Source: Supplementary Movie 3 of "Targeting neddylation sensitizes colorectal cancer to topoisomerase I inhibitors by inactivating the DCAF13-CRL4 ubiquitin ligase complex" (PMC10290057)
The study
The authors combine drugs in human colorectal cancer cells and ask how blocking neddylation (attachment of the small protein NEDD8 to other proteins) affects cells given inhibitors of topoisomerase I (TOP1), a nuclear enzyme that cuts and reseals one DNA strand to relieve twisting.

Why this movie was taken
It is one of eight films of single TOP1 molecules in live cells under different drugs. Here the cells had 2 h of SN38 (a TOP1 inhibitor) with pevonedistat (PEV, which blocks the NEDD8-activating enzyme); PEV was given before SN38 and kept on with it. Other films show vehicle only, SN38 alone, or SN38 with blockers of ubiquitin activation or the proteasome. The cells are given as HCT116, although the movie legend also mentions U2OS. The yellow-green signal is HaloTag-labelled TOP1; the dye is not named. Single panel, inclined laser illumination, 500 frames, printed clock 0.00 to 9.98 s (about 0.02 s per frame). No scale bar.

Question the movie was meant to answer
How many TOP1 molecules are seen, and how do they move, in cells given both drugs?

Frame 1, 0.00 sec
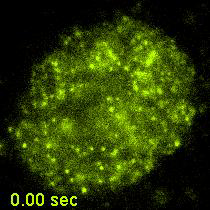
TOP1 relieves the twist that transcription and replication put into DNA: it nicks one strand, stays covalently attached to the cut end through a tyrosine while the helix swivels, then reseals and leaves, normally within a fraction of a second. SN38 wedges into the cut site and slows resealing, so TOP1 stays trapped on DNA. From other work, trapped TOP1 can be ubiquitinated and degraded by the proteasome, partly through cullin-RING ligases, which need NEDD8 on their cullin to be fully active. Pevonedistat should silence those ligases, so the film probes whether trapped TOP1 persists and stays still.

At this first moment the nucleus holds abundant labelled TOP1: dozens of compact spots, a diffuse haze and several brighter patches fill its rounded, lobed area, while the surroundings are nearly empty. Compact spots probably are molecules held still long enough to form a sharp image, whereas the haze may combine fast-diffusing and out-of-focus TOP1. The patches probably contain several overlapping molecules, so spots there cannot be counted singly. Dimmer central zones might be nucleoli, which TOP1 leaves under camptothecin-type drugs in other studies, but no marker confirms this. One frame cannot show binding or mobility, nor a drug effect without the companion films.

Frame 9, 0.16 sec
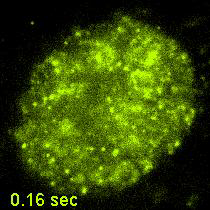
Part of the TOP1 pool is held in place while the rest keeps moving. Many spots, such as several along the nuclear edge and a pair near the centre, stay within about their own width for 0.16 s, long enough for a freely diffusing nuclear protein to wander several spot widths. These molecules are therefore probably bound to chromatin. Ordinary TOP1 binding can also last this long, so trapping by SN38 is not yet shown.

Other molecules are less settled. One beside an upper patch shifts by roughly a spot width over about 0.1 s and is then lost, while a neighbour of a steady central spot vanishes in the last step, through release, movement out of focus or dye blinking. The patches keep their places while their inner grain reshuffles, as if molecules exchange within a TOP1-rich region.

The haze brightens across the nucleus, too fast for new TOP1 synthesis; dye activation or illumination is likelier, so it does not show accumulation.

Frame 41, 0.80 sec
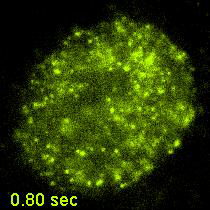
A subset of TOP1 now stays put for most of a second, strengthening the case that it is chromatin-bound. The pair near the nuclear centre, a spot inside the lower-left margin and several along the edge keep their positions through the interval. That is long for a single nick-and-reseal cycle and fits SN38 trapping, but repeated rebinding at one site, or ordinary long-lived binding, could look the same.

Turnover continues around them. In the lower nucleus a loose, hazy patch tightens into a bright cluster by about 0.5 s, then thins to two neighbouring spots by 0.8 s. Probably a few molecules arrived or came into focus and some then left or bleached. A bright spot at the left edge drops sharply at about 0.3 s to less than half its brightness, and the dimmer remainder keeps the site to 0.8 s, as if one of two close molecules was released or bleached.

The haze has faded, so the earlier brightening was transient. Bleaching probably contributes, so the fading does not show TOP1 degradation, and the clearer spots do not by themselves mean more binding.

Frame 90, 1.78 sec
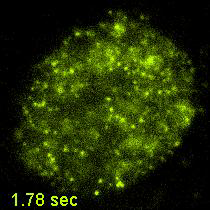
The persistent TOP1 subset now spans almost 1.8 s, so these molecules probably sit on chromatin through far more than one quick relaxation cycle. The central pair stays within about a spot width, flickering in brightness, and small spots below the upper patches and along the upper-left margin also recur in place. SN38 trapping would explain this, but so would different molecules rebinding at the same sites.

Exchange continues beside them. Right of the nuclear centre, TOP1 gathers into a bright cluster at about 1.3 s that has largely broken up by 1.46 s. A spot at the upper-right edge is lost early, while one at the lower edge appears by 1.62 s and stays through 1.78 s; it could be a molecule binding, entering focus or leaving a dark dye state.

The brightest upper-right patch keeps its position although TOP1 signal around it weakens, suggesting a lasting TOP1-rich region. Bleaching could cause that weakening, so it does not measure TOP1 loss.

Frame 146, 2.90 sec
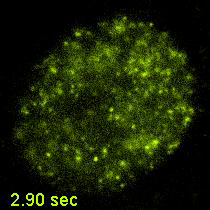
The immobile TOP1 fraction outlasts another second, but individual stays within it now end. One of the central spots and another at the upper-left margin hold position to 2.90 s, consistent with TOP1 held on chromatin. The other central spot goes out in a single step at about 2.0 s and returns to its site for only about 0.15 s near 2.5 s, suggesting blinking or rebinding there. Of two small spots below the upper patches, one ends in a single step at about 2.76 s, while its neighbour is still held and only dims at 2.90 s. Release, bleaching or a dark dye state could end the first; the steady neighbour makes a focus shift unlikely.

New stable sightings replace some of these. A TOP1 spot appears in the lower nucleus by 2.16 s and stays through 2.90 s, while two bright spots emerge late in the lower-right haze. Binding, entry into focus or dye recovery could produce either.

The upper-right patch loses its bright core but leaves a cluster of dimmer spots, so the region remains TOP1-rich while its dense centre was less lasting than I suggested.

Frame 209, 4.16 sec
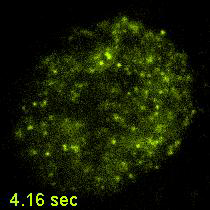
TOP1 keeps exchanging while a few molecules, or a few sites, hold it for a second or more. The longest-watched central stay ends: the remaining member of the original pair, in place since the film began, disappears in a single step at about 3.44 s, while a third spot just beside it holds to 4.16 s. That loss could be release after resealing, but bleaching would look the same. A spot inside the lower-left margin recurs in place, so not every long stay ends.

Other stays resume or begin. Beside the upper patch, TOP1 signal returns at about 3.06 s to the site that went dark at 2.76 s, within a fraction of a spot width, and then remains for a full second. So short a gap fits blinking of one chromatin-bound, probably SN38-trapped molecule, though another molecule could have bound the same site. Within the patch, a bright focus forms at about 3.44 s and persists, joined by close neighbours, so it is probably several molecules. Another spot holds at the upper-right edge from about 3.62 s. By contrast, the two bright spots in the lower-right haze are gone by 3.12 s, so those sightings were brief.

The haze thins, probably mainly through bleaching, so fewer visible molecules need not mean TOP1 degradation.

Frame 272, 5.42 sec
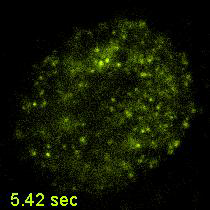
The held TOP1 fraction persists even as particular stays end. The site beside the upper patch has kept its signal without a break since its return at about 3.06 s, some 2.4 s, and a site inside the lower-left margin has kept signal within about a spot width for roughly 4 s. Sites at the left margin and in the lower-right nucleus also hold. Such stays fit SN38-trapped TOP1 on slowly moving chromatin, although rebinding remains possible.

Other stays are shorter. The upper-right edge spot lasts through 4.80 s and is gone by 5.00 s, while a central spot goes out in one step at about 5.0 s; release or bleaching could explain either. TOP1 appears near the upper edge by 4.80 s, brightens, then dims by 5.42 s.

Within the upper patch, the bright focus fades by 5.20 s beside a lasting spot, and another appears next to it by 5.42 s. The patch therefore probably contains several sites with different residence times. Whether pevonedistat prolongs these stays needs the SN38-only film.

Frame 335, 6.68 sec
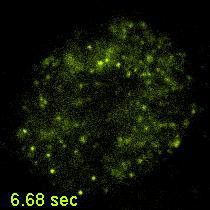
The upper patch now holds its TOP1 most stably. The two spots inside it and the one beside it stay within about a spot width of their places at every sampled moment, though the pair's brightness fluctuates. The outer site has now kept signal without a break for about 3.6 s, which strengthens the case for chromatin-held TOP1, probably SN38-trapped, although rebinding at one site still fits.

New stays begin elsewhere. Just above the patch, TOP1 appears in one step at about 5.55 s and is still there at 6.68 s; another molecule near the lower edge holds from about 5.7 s, and two sites at the left and lower-left margins from about 6.2 s. The long-held site inside the lower-left margin goes dark at about 5.9 s, after roughly 4.5 s of signal, and lights up again in place at about 6.64 s, so some apparent departures are probably blinking or rebinding.

Short stays continue on the right: several spots there vanish within about 0.4 s, while one lower down lights up by about 6.0 s and holds to about 6.5 s, then blurs. With bleaching also ending tracks, these durations are not release rates.

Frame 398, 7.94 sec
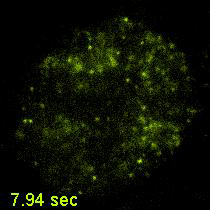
The longest-lived TOP1 stays in the upper patch come to an end while other sites keep holding. They end one at a time, as separate molecules would: the right-hand spot of the pair goes at about 6.8 s, the outer site at about 7.05 s after 4 s without a break, and the brighter spot inside the patch stays put through 7.32 s, then dissolves into haze by 7.6 s. The patch is thus less lasting than my last note implied, whether through resealing and release or bleaching.

Elsewhere, TOP1 just above the patch has kept its place for about 2.4 s, and two sites near the lower-right margin hold throughout while flickering, consistent with chromatin-bound, probably SN38-trapped enzyme or rebinding. A lower-nuclear spot remains until 7.72 s and then disappears; most bright lower-left spots go sooner.

New stays begin at the upper edge by 7.10 s and within the dim centre by 7.32 s, both still present. The dim zone is therefore not strictly TOP1-free, though this molecule could lie above or below a nucleolus.

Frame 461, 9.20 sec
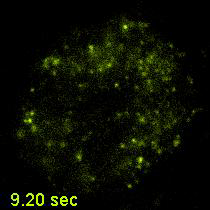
A reduced but persistent TOP1 fraction remains fixed while other sites gain and lose signal. TOP1 just above the upper patch has now stayed within about a spot width for some 3.7 s, approaching the 4 s unbroken stay of the site beside the patch. A close pair at the left margin also holds throughout, joined by neighbouring TOP1 from about 8.56 s, and one lower-right site flickers without moving. These stays fit chromatin-bound, probably SN38-trapped enzyme, although rebinding at one site remains possible.

Elsewhere, stays end and begin. The molecule in the dim centre goes out at about 8.26 s, after roughly a second. At the upper edge a second TOP1 spot appears just inside the first at about 8.26 s, with both visible together until the outer one fades from about 8.4 s, and only the inner one stays bright to 9.20 s. Beside the dim centre, one spot steps down just after 8.92 s as another lights up nearby; both are bright in the same frame and a trace of the first remains. This overlap suggests separate molecules rather than one hopping.

The lower-right cluster resolves into scattered spots and the haze thins, which bleaching could explain without TOP1 degradation.

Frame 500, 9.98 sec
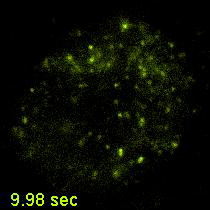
TOP1 ends the film as it began: some molecules stay fixed, probably on chromatin, while others arrive and leave. Just above the upper patch, TOP1 has kept its site for about 4.4 s, among the longest unbroken stays in the film. Upper-edge, lower-right and central sites also hold throughout, beyond a typical relaxation cycle and consistent with SN38 trapping, although rebinding is not excluded.

The left-margin cluster falls to two spots by 9.46 s and one by 9.60 s, as expected if molecules release or bleach separately. A lower-edge spot goes out in one step at about 9.54 s. New TOP1 in the lower nucleus appears by 9.60 s and stays, whereas signal beside a steady spot right of the dim centre shifts by about a spot width, perhaps through local mobility or exchange.

Many TOP1 molecules therefore remain visible, with fixed and exchanging fractions. Whether pevonedistat preserves more trapped TOP1, by silencing cullin ligases, needs tracking against the SN38-only film.

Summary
TOP1 nicks one DNA strand, lets the helix unwind, and reseals it. SN38 slows resealing and so holds TOP1 on DNA, while pevonedistat should disable cullin ligases that help destroy trapped TOP1. At 0.00 s the nucleus contains dozens of TOP1 spots, denser patches and a haze of probably mobile or out-of-focus molecules. Many spots switch on or off in a single step while keeping their place, as single molecules held on chromatin would. Of a central pair fixed from the start, one is lost at about 2.0 s and the other at 3.44 s. A site beside the upper patch holds from 0.00 to 2.76 s, goes dark for 0.3 s, and holds again to about 7.05 s; one above the patch lasts from about 5.55 s to the end, about 4.4 s. Such stays fit SN38-trapped TOP1, although rebinding remains possible. Neighbouring molecules come and go within fractions of a second. By 9.98 s the nuclear signal has fallen to about a fifth, as bleaching would produce, so this does not show degradation.

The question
Partly. With both drugs, about a hundred TOP1 spots stand out at first, too crowded in patches to count exactly, and roughly thirty by the end at the same brightness limit. Many are nearly immobile: a spot is found within its own width one second later in 42% of cases here, 46% in the SN38-only film and 9% in the vehicle film, where 2 to 4% is expected by chance. The stillness therefore goes with SN38, and pevonedistat adds no visible slowing. In other work camptothecin also immobilised most TOP1 molecules in U2OS cells, and lowered their number by 45% (PMC8373905). The SN38-only film starts with about forty spots, but its nuclear area is half as large, so spot density is similar. With one cell per film, these movies cannot show whether pevonedistat preserves trapped TOP1; that needs counts over many cells. Bleaching, blinking and focus also end tracks, so these are not true residence times.

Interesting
First, TOP1 signal returns to certain sites. The site beside the upper patch comes back after 0.3 s within a fraction of a spot width, and one inside the lower-left margin comes back after about 0.7 s, at 6.64 s. Dye blinking of one trapped molecule is the simplest reading, but repeated cutting at a highly twisted locus is possible. Recurrence is sure, the cause unsure. Compare fixed cells, and test two-colour sparse labelling for different molecules at one site.

Second, the upper regions stay TOP1-rich to 9.98 s while their individual spots turn over. They might be transcription-rich neighbourhoods that retain TOP1, or simply thicker nucleus in focus. Moderately sure of the pattern; image RNA polymerase II and DNA together, then block transcription.

Third, the central zone stays poor in TOP1 throughout, with few spots inside it. A nucleolus that has lost TOP1 is possible, but so is sparse chromatin. Low confidence in identity; add a nucleolar marker and compare vehicle with SN38.

